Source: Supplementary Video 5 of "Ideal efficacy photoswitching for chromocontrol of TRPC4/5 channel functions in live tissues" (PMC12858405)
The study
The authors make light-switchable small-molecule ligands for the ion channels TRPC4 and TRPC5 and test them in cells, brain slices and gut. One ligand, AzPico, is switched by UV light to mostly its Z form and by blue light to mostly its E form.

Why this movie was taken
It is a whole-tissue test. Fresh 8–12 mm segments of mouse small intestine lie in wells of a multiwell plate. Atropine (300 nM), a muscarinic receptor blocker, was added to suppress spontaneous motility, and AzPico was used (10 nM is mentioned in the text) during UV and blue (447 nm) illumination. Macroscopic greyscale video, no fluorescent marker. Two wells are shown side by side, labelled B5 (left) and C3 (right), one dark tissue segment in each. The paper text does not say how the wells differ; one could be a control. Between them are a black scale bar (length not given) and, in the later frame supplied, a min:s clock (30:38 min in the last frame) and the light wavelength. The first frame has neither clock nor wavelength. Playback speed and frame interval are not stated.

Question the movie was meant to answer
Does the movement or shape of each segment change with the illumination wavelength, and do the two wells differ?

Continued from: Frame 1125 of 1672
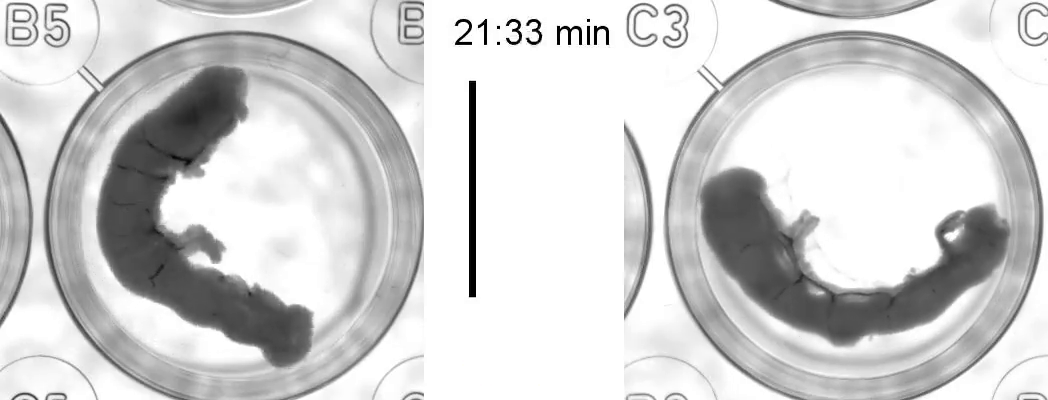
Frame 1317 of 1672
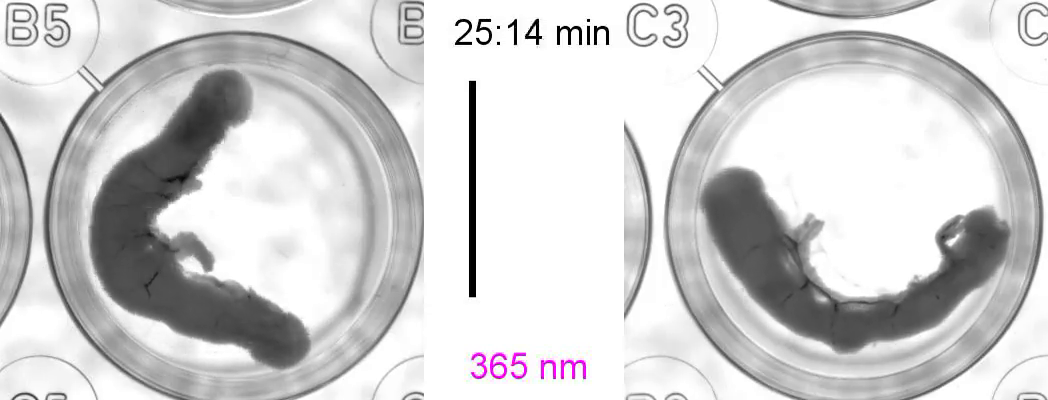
The B5 muscle completes another cycle: it relaxes partly in the dark, goes quiet after blue light, and contracts again under UV. By 22:08, before any blue label, bouts have nearly stopped and the tube has settled back toward the well wall, but it then stays about 8% short until 22:35, when 447 nm appears. It makes one small contraction at 22:39, and during the rest of the blue exposure it regains most of that length and the upper mesenteric gap opens; the shape then holds in the dark until 24:43. Blue therefore seems to release residual tone as well as prevent the next bouts, as expected if E-AzPico leaves TRPC4 closed and slow waves below threshold. Blue light can also partly relax mouse colon by itself, at least with added retinal (PMC8716924).

With 365 nm on from 24:43, B5 shortens slowly from about 24:53, and at 25:14 it is folded into a V, its upper arm slimmed, its gap closed and its wall off the well edge. C3 also lies still before UV, then its left arm shortens and thickens from about 25:00, losing its flared rim. C3 has now done this under several UV exposures to a similar extent, so its response looks repeatable, though a direct UV effect remains possible.

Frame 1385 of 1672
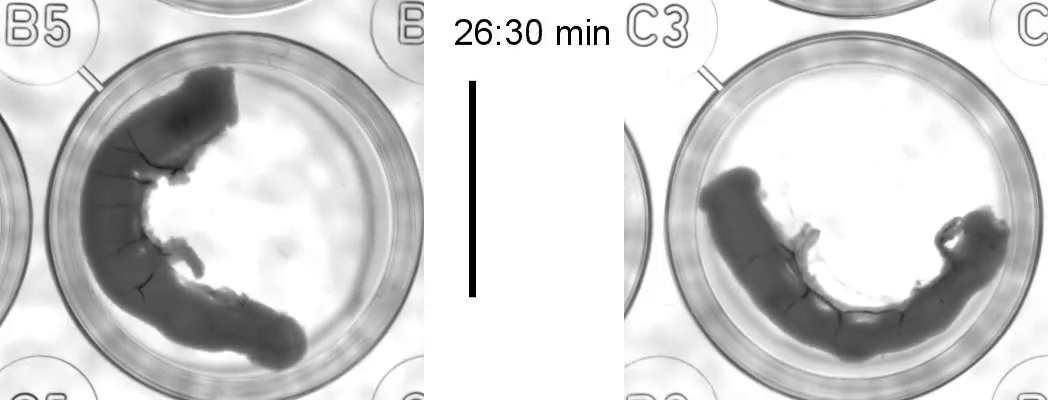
The B5 muscle keeps contracting after UV ends, but its bouts become fewer in the dark and shrink toward the upper end. UV ends by 25:17 with the tube about 15% short, and by 25:24 the slim upper arm has shortened and thickened, so longitudinal muscle probably now dominates. At 25:38 the arm hooks inward, with a deep dent on its outer side, as a local contraction would produce. It straightens by 25:52, and the upper mesenteric gap partly reopens. After some 20 s of near-calm a further bout at 26:16 shortens the tube again by about 8% and turns the cut end toward us, while the lower arm stays almost still.

Activity lasting over a minute fits persisting Z-AzPico keeping TRPC4 partly open. The spacing of the bouts without blue light again suggests desensitisation, calcium-store depletion or fatigue.

C3 is shortest and thickest at about 25:21, some 10% below its resting length, then its left arm lengthens, slims back toward its resting width and regains its flared rim without further visible bouts after 25:52. Its muscle therefore relaxes well before blue, unlike B5's.

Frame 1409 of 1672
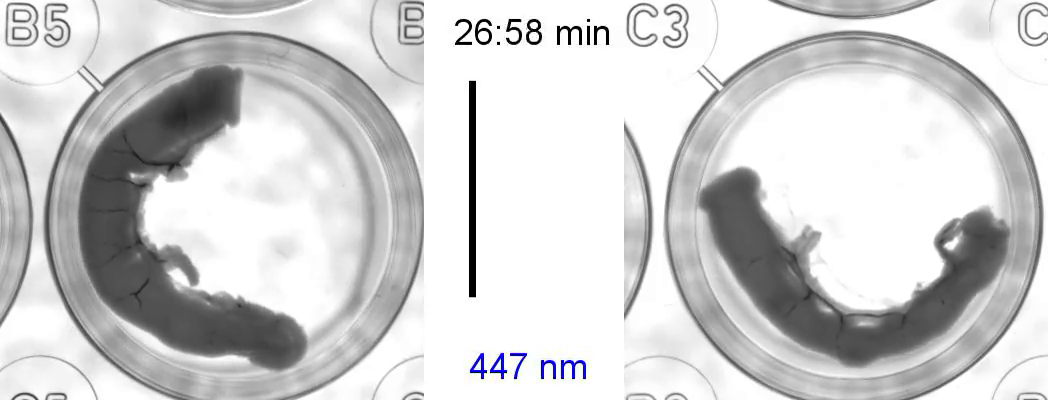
The B5 muscle makes one more small movement early in blue light, then relaxes. The 447 nm label is on by 26:37. At 26:40 and 26:44 the upper cut end turns toward us again, as it did at 26:20 in the dark, while the middle and lower arm stay almost still. By 26:51 it has turned back, and it holds that position through 26:58. The upper mesenteric gap widens gradually meanwhile, which suggests that residual longitudinal tone is fading.

Since this movement resembles the pre-blue bouts, it is probably the last of them, driven by Z-AzPico not yet converted, rather than a response to blue. Falling TRPC4 current as E-AzPico accumulates would let the muscle repolarise. However, the bouts were already weakening in the dark, so blue cannot take all the credit; continued quiet after it ends would be stronger evidence.

C3 barely changes, so its muscle had already relaxed before blue arrived.

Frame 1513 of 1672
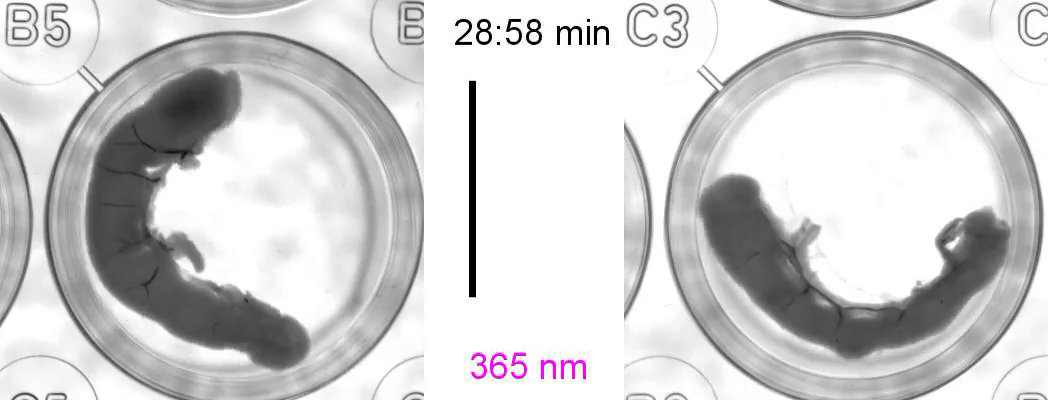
The B5 muscle stays relaxed through blue light and the dark that follows, then contracts again once UV returns. Its arc, vessel positions and open mesenteric gaps barely change from 26:58 to 28:38, although the blue label has gone by 27:14. That meets the test I set of continued quiet after blue, and fits E-AzPico leaving TRPC4 mostly closed.

365 nm is on from 28:34, and B5 is still at rest at 28:38. At 28:55 it contracts sharply: the tube is about 13% shorter, its upper end rounded and drawn in, and its middle and lower arm pulled off the well wall. By 28:58 it has partly let go, but stays short with the upper mesenteric gap narrowed. The lower arm looks slimmer, probably from circular tightening as Z-AzPico reopens channels. No deep V forms.

C3 also waits for UV, then its left arm thickens and loses its flared rim, with the tube about 6% shorter by 28:58. Both segments have now responded to all eight UV exposures, so chance is very unlikely, but ligand and direct UV effects remain unseparated.

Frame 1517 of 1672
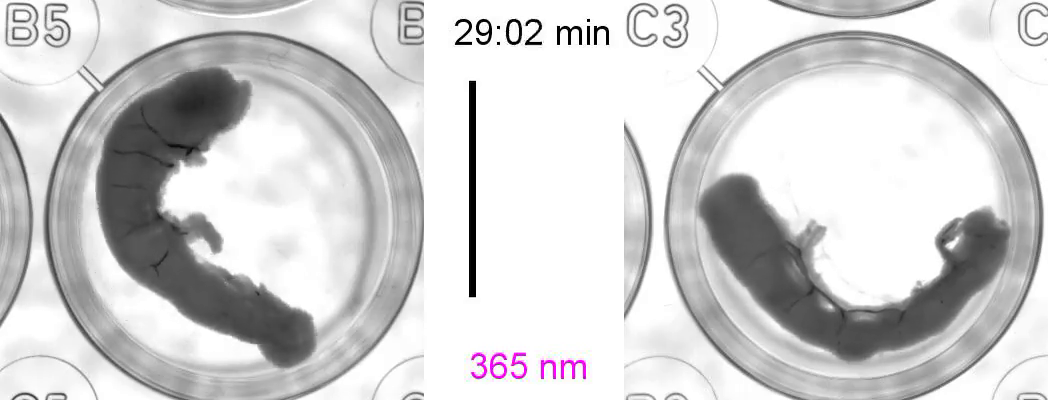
The B5 muscle contracts again under UV, and the pull spreads along most of the tube. Within about 3 s the remaining upper mesenteric gap closes, and by 29:02 the middle and lower arm have moved farther off the well wall. The tube shortens by about 7% in this time, to about 15% below its resting length, so longitudinal muscle is pulling. The lower arm slims and straightens, leaving a sharper neck behind its flared cut end, as circular muscle tightening there would do. The wall also rolls slightly, and the mesenteric flap is carried along.

After the brief release at 28:58 this is a second bout rather than one steady build-up, as in earlier UV exposures. Z-AzPico has probably opened enough TRPC4 for slow waves to trigger calcium entry over a long stretch.

C3 holds its thickened left arm almost unchanged, so its muscle is probably between visible movements.

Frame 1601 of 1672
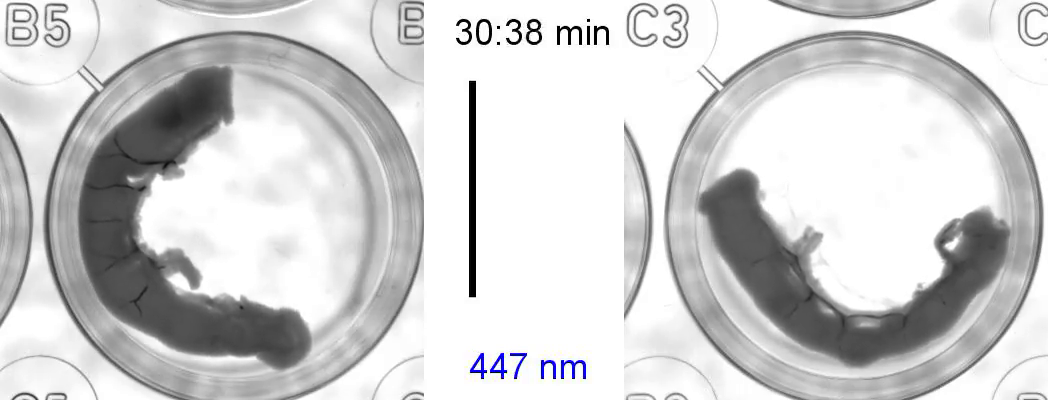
The B5 muscle reaches its shortest as UV ends, then relaxes in the dark before blue light appears. UV ends by 29:09, when the tube is about 15% below its resting length; from then the arc opens and the tube moves back toward the well wall. The upper mesenteric gap reopens by 29:50 and widens slightly by 30:07, and the shape then barely changes. When 447 nm appears, at about 30:28, no bout is left to stop, although the tube is still some 3–4% short.

No deep V or renewed bout appears in the dark. After the previous UV exposure, bouts continued for over a minute. This faster, smoother decline suggests fading excitability, probably from channel desensitisation, calcium-store depletion or tissue fatigue, because Z-AzPico should still be present.

C3 is also shortest as UV ends, about 8% below rest, and its left arm relaxes before blue, slimming and regaining its flared rim mainly between 29:19 and 30:07. Its parallel timing still leaves ligand and direct UV effects unseparated.

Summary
The intestinal wall shortens when ICC slow waves bring smooth muscle to the threshold for calcium entry. Atropine removes muscarinic drive, so AzPico probably adds excitation directly through TRPC4. The movie runs eight regular cycles: about 34 s of 365 nm, about a minute of dark, about 34 s of 447 nm, and again over a minute of dark. UV begins at 1:43, 5:34, 9:22, 13:13, 17:04, 20:41, 24:43 and 28:34. Each time both segments start to move within about 20 s and contract most near the end of UV or in the dark after it. B5's greatest shortening is 15–23% of its resting length, C3's about 7–12%. Bouts then fade in the dark, often incompletely. Both segments are nearly still by the end of each blue exposure or soon after, and usually remain so until UV returns. The exceptions are B5's contractions in the dark at 5:13 and 8:37–9:14, and small C3 twitches before the first UV, so atropine did not abolish spontaneous activity.

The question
Yes, movement and shape follow wavelength, in both wells. All eight UV exposures start contractions (for example frames 101, 705, 905, 1317, 1513). Blue has two effects. C3 lengthens faster during every blue exposure than in the preceding half-minute, and B5 does so in seven of eight; and from the third blue exposure on, the dark calm is unbroken (697, 905, 1085, 1513). Blue does not act at once: contractions occur in its first 15 s (3:37, 11:19, 15:10), and much relaxation precedes it (789, 973, 1601). The wells differ in degree, B5 shortening about twice as much, but share their timing. C3 is thus not an inert control. Without known treatments, the movie cannot separate Z-AzPico at TRPC4 from direct effects of light or heat; blue light alone can partly relax mouse colon, at least with added retinal (PMC8716924).

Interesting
First, the style of B5's contraction changes. Around the first two UV exposures it becomes shorter and about 10–14% narrower, its silhouette shrinking by 20–27%. From the fourth it becomes shorter but thicker, with little loss of silhouette. C3 drifts the same way. Circular muscle may dominate early, perhaps expelling contents, and longitudinal muscle later, as circular muscle tires or the lumen empties. The shape change is clear; its cause is not, because rolling can alter the outline. Pressure and two-axis force recording would test it.

Second, B5's activity in the dark after UV declines: bouts run right up to blue in the early cycles but are absent in the eighth, although UV still shortens it by 15%. Channel desensitisation, calcium-store depletion or fatigue could explain this. I am moderately sure of the trend, with only one segment each. Vehicle wells, TRPC4-knockout gut and a longer rest between cycles would test it. B5 also slides around its well, its upper end retreating and its lower end advancing by more than a tube width, so end positions alone do not measure shortening.

Third, after the first two UV exposures B5's bouts recur about every 10–16 s, far slower than mouse slow waves, which cycle every 1.2–1.5 s (PMC4740389). Z-AzPico may raise excitability so that only clustered slow waves, or neural bursts, trigger visible contractions. I am unsure, because frames 1.15 s apart can alias faster rhythms. Faster imaging with calcium recording, with and without tetrodotoxin, would separate these.

